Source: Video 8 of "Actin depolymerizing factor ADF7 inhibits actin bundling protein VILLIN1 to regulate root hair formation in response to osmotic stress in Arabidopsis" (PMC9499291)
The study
The authors use Arabidopsis mutants and overexpression lines to ask how the actin-depolymerizing factor ADF7 and the actin-bundling protein VILLIN1 (VLN1) act on actin filaments in root cells, and how this relates to root hair formation and osmotic stress.

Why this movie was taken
It belongs to a set of live recordings of single actin filaments in epidermal cells of the root elongation zone, made to compare filament behaviour, here bundling, between wild type and mutants. This one is the double mutant adf7 vln1, line #1. Actin filaments are labelled with fABD2-GFP (green). Laser scanning confocal, 100x oil objective; the methods give one image every 3 s, but this file has only 8 frames, with a printed clock running from 243 s to 282 s. One panel. Yellow and blue dots were added by the authors; the paper does not explain them, but they probably trace two filaments. A white scale bar is drawn; its length is not stated for the video (10 µm in the related figure).

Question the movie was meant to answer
How do individual actin filaments behave relative to their neighbours over time in this double mutant, and do they bundle?

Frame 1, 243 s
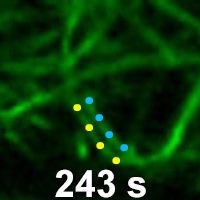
The cortical actin array of an elongating root epidermal cell is a meshwork of thin filaments and thicker bundles lying beneath the plasma membrane, serving as tracks for myosin-driven organelle and vesicle movement. Its architecture depends on turnover: filaments grow from their ends, are severed and depolymerized by ADF proteins, and are crosslinked by bundlers such as villins when they come close and align. This cell lacks ADF7 function, which should reduce severing, and VLN1, a bundler. The test is whether neighbouring filaments can still zipper together, presumably using other villins, fimbrins or other crosslinkers.

fABD2-GFP binds along F-actin, so brightness roughly reports how many filaments share a track. The array is still mixed: a strongly labelled cable curves along one side, while dimmer strands cross and branch elsewhere, so losing both proteins has not abolished thick cables. The two marked filaments are faint, consistent with single filaments or very thin bundles. They run nearly parallel, about a fifth of the scale bar apart, with a weakly labelled gap between them. Both run into the curved cable, but at separate points and without drawing together on the way. They are therefore aligned but not yet bundled along this stretch; their shared anchorage on the cable could be where zippering would start, though one frame cannot show it.

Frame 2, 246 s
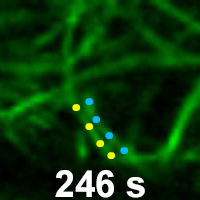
The two marked filaments have moved closer within 3 s, and they come nearest away from the curved cable. Between the first and second pairs of dots the gap has filled with fABD2-GFP signal, and the band there is brighter, as expected if two filaments nearly share one track. Just beyond, both filaments have bent inward and narrowed their spacing by about a fifth. Toward the cable their spacing is unchanged and a dim gap still separates them. This weakens my earlier suggestion that zippering would start by the cable.

Because both filaments shift inward, existing filaments have probably been displaced by myosin-driven flow, tension from attached cables or thermal bending. Speed alone does not exclude new polymer in the gap: in hypocotyl epidermis, cortical filaments grow at about 1.7 µm/s (PMC13280191), so several micrometres could be added in 3 s. If the contact is real, remaining crosslinkers such as other villins or fimbrins could capture the pair there and extend the join. One frame cannot separate that from a brief crossing or an overlap within the optical section; persistence and spread would argue for bundling. The thick cables nearby largely keep their layout, so the convergence is mostly local.

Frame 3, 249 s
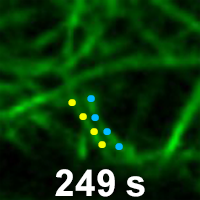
The contact between the two marked filaments has not held: within 3 s the gap has reopened where they had nearly met. Two faint fABD2-GFP strands with a dim gap between them now run past the second pair of dots, and they also remain separate nearer the curved cable. The parting is small, and mid-length they are still slightly closer than at 243 s. The 246 s approach therefore looks more like a transient encounter, or filaments blurred together, than the start of stable zippering.

Such a quick reversal suggests that too few crosslinks formed to resist the forces moving the filaments, probably cytoplasmic streaming, tension from attached cables or thermal bending. Missing VLN1 could contribute, but only comparison with wild type could show that. The filaments persist along most of their traced length, with no clear break, so severing need not explain their separation.

Farther up, the strand linking the marked pair to the crossing cables brightened at 246 s and has now largely faded back. That is more likely a brief move into focus, or a passing overlap, than filament loss.

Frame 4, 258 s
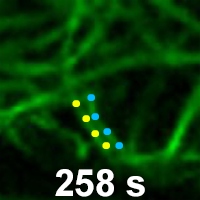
The marked filaments are closing on each other again, mainly mid-length. Over these 9 s the filament on the side of the short neighbouring strand bends toward its partner between the second and third pairs of dots, while the partner moves less there. The spacing at this point is now about three quarters of that at 243 s, and the gap has filled with weak fABD2-GFP signal. Nearer the curved cable the filament does not follow this inward shift, and two strands remain. The pair stays broad rather than becoming one compact, brighter track, so this is approach, not yet clear bundling.

A shift confined to the middle suggests local bending between anchored ends, rather than the whole filament being carried sideways. Streaming or a passing organelle could push it, or a change in tension could let it bow. Nearby, the curved cable has flattened where the pair joins it, and the short strand now appears connected to a side branch, so local tension may have changed. Residual crosslinkers could now engage the pair, but a lasting join is needed to show that.

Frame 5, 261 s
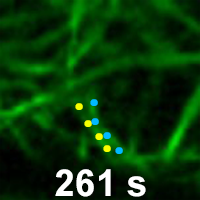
The two marked filaments come nearest along their middle, the strongest sign so far that they may be starting to bundle. Between the second and third pairs of dots their spacing has fallen to about half of that at 243 s. The two dim edges seen 3 s ago have merged into one fABD2-GFP band, still wider than one marked filament alone. The filaments are therefore close enough to blur together, but have not collapsed into one compact track. Toward the curved cable the gap has filled and the signal has risen, yet the pair narrows only slightly. Toward the crossing cables they still splay into a fork. The approach is thus a waist between two open ends.

Repeated encounters probably give remaining crosslinkers, such as other villins or fimbrins, another chance to capture the pair. Since the 246 s contact was lost within 3 s, this one must outlast that, and lengthen, to count as bundling; overlap in the optical section remains possible.

The short neighbouring strand has largely lost its apparent link to the side branch: the last piece beside it has faded through focus shift, movement or filament loss, so that attachment was short-lived or only apparent.

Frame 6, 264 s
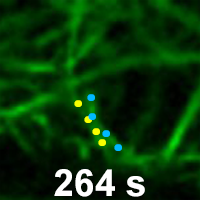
The marked filaments keep their close approach for another 3 s, but it does not spread. At the waist, just below the second pair of dots, their spacing is unchanged at about half of that at 243 s, and the fABD2-GFP signal is still one band. Toward the curved cable both filaments have shifted toward the side of the short strand, the nearer one slightly more, so the gap there opens a little and a broader band lies between the traces. With the fork toward the crossing cables still open, the pair pinches at a waist and splays at both ends.

Progressive zippering should lengthen the contact, so this looks more like a crossing or a local crosslink that has not propagated. Because the two filaments move sideways together, they are probably carried by the same streaming or tension, with few crosslinkers, if any, holding the waist. The waist has outlasted the 246 s contact, so capture there remains possible.

A short arm again leaves the short strand on the side of the branch, but it follows a different path from the link at 258 s and stops short of the branch. It could be a moving filament, or another one entering focus, rather than the same link restored.

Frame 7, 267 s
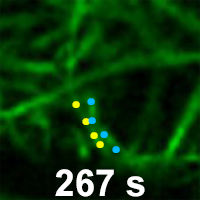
The marked filaments stay close at the waist for a third image but do not zipper outward from it. At the second pair of dots they still run side by side, perhaps slightly looser than at 264 s. Toward the curved cable, the broad band has resolved into two faint fABD2-GFP strands with a dim gap between them, and the fork toward the crossing cables remains open. About 6 s of proximity makes a chance touch less likely, but a shared point without a lengthening, brightening track fits a crossing or a few local crosslinks better than bundling. Losing VLN1 could limit such spread, though this cell alone cannot show it.

Just beyond the fork, two cable segments that were offset from 258 to 264 s again line up as one nearly straight cable, roughly as they did at 249 s. The junction is no brighter than it was then, so this looks like reversible swinging or sliding of existing cables, or a focus change, rather than new cable being built. The wider network thus keeps shifting while the thin pair stays splayed. The arm beside the short strand has faded again, so any link to the side branch is unstable or only apparent.

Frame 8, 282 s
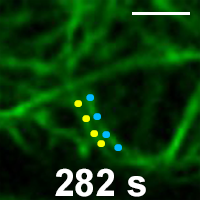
The marked filaments have come apart at the waist and again run side by side as two faint, nearly parallel strands, so this encounter ends without bundling. Around and just below the second pair of dots both filaments have moved outward by similar amounts, restoring most of the spacing seen at 243 s. The weak fABD2-GFP signal between them does not form a brighter shared track. Any crosslinks at the waist, which I raised at 264 and 267 s, were therefore too few or too short-lived to hold it, and a crossing or close pass remains possible. The 15 s between these images hides when the pair let go.

Both filaments can still be traced after 39 s. Single cortical filaments in wild-type hypocotyl epidermis last only about 15-20 s (PMC13280191), so this fits slow severing without ADF7, although thin bundles also last longer and the pair was not followed through the gaps. Nearby thick cables persist, so this pair's failure to bundle is not a general loss of bundles. Weak capture fits the loss of VLN1, but that needs wild-type and single-mutant comparisons.

The short strand again appears joined to the side branch, now by a thin strand more continuous than the one at 258 s, so that link can return.

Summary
Cortical actin in an elongating root epidermal cell works as a network of tracks. Myosin-driven flow and tension probably move the filaments, crosslinkers join them when they touch, and severing proteins such as ADFs cut them. Without ADF7 and VLN1, this cell still has thick cables, and its two marked thin filaments repeatedly approached without merging. They ran nearly parallel at 243 s, about a fifth of the scale bar apart, came closer at 246 s and reopened slightly at 249 s. One filament bent toward the other mid-length by 258 s. At 261 and 264 s they pinched to about half their starting spacing at a waist, which stayed close at 267 s. By 282 s both had moved outward and most of the starting spacing had returned. Nearer the curved cable they narrowed only slightly throughout. Both remained traceable for 39 s with no clear break. Probably too few crosslinks formed to hold them, and the blurred waist may have been optical overlap. Neighbouring cables kept most of their layout.

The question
The movie answers partly. The marked filaments move toward and away from each other but do not form a lasting bundle. Their approach at 246 s and from 261 to 267 s makes bundling plausible, while the partings at 249 and 282 s show that closeness was not converted into a stable, compact shared track. The study's companion recordings give a comparison: the wild-type pair merges progressively within 18 s and the adf7 pair within 15 s, while the vln1 pair stays forked for 57 s. The double mutant resembles vln1 here, which fits weak bundling after VLN1 loss; VLN1 is known as a simple, calcium-insensitive bundler (PMC3426786). But each recording is one chosen pair, and this one has faint signal, lasts 39 s and is unsampled for 15 s before 282 s. It cannot give a bundling frequency, exclude bundling elsewhere in the cell, or firmly assign the behaviour to one protein.

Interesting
1. The pair came close in nearby but not identical mid-length regions: between the first and second pairs of dots at 246 s, and just below the second pair at 261–267 s. This could be a moving crossing, weak crosslinks or bending between anchored ends. I am moderately sure of the positions and unsure of the cause. Faster imaging at several depths, with a tagged fimbrin or another villin, would test it.

2. Beyond the fork, cable segments that lay nearly in line at 249 s were offset at 258–264 s and lined up again at 267 and 282 s. Thick cables may therefore swing or slide reversibly without being rebuilt. I am moderately sure of the alignment, since focus shift could contribute. Photobleached marks on the cables and myosin inhibition would test sliding.

3. The short neighbouring strand appeared linked to a side branch at 258 s and most clearly at 282 s, while at 264 s it had only a short arm that stopped before the branch. It could be a flexible tether that swings in and out of focus, or a filament repeatedly lost and regrown. My confidence is low. Z-stacks, and latrunculin to block regrowth, would help separate these.

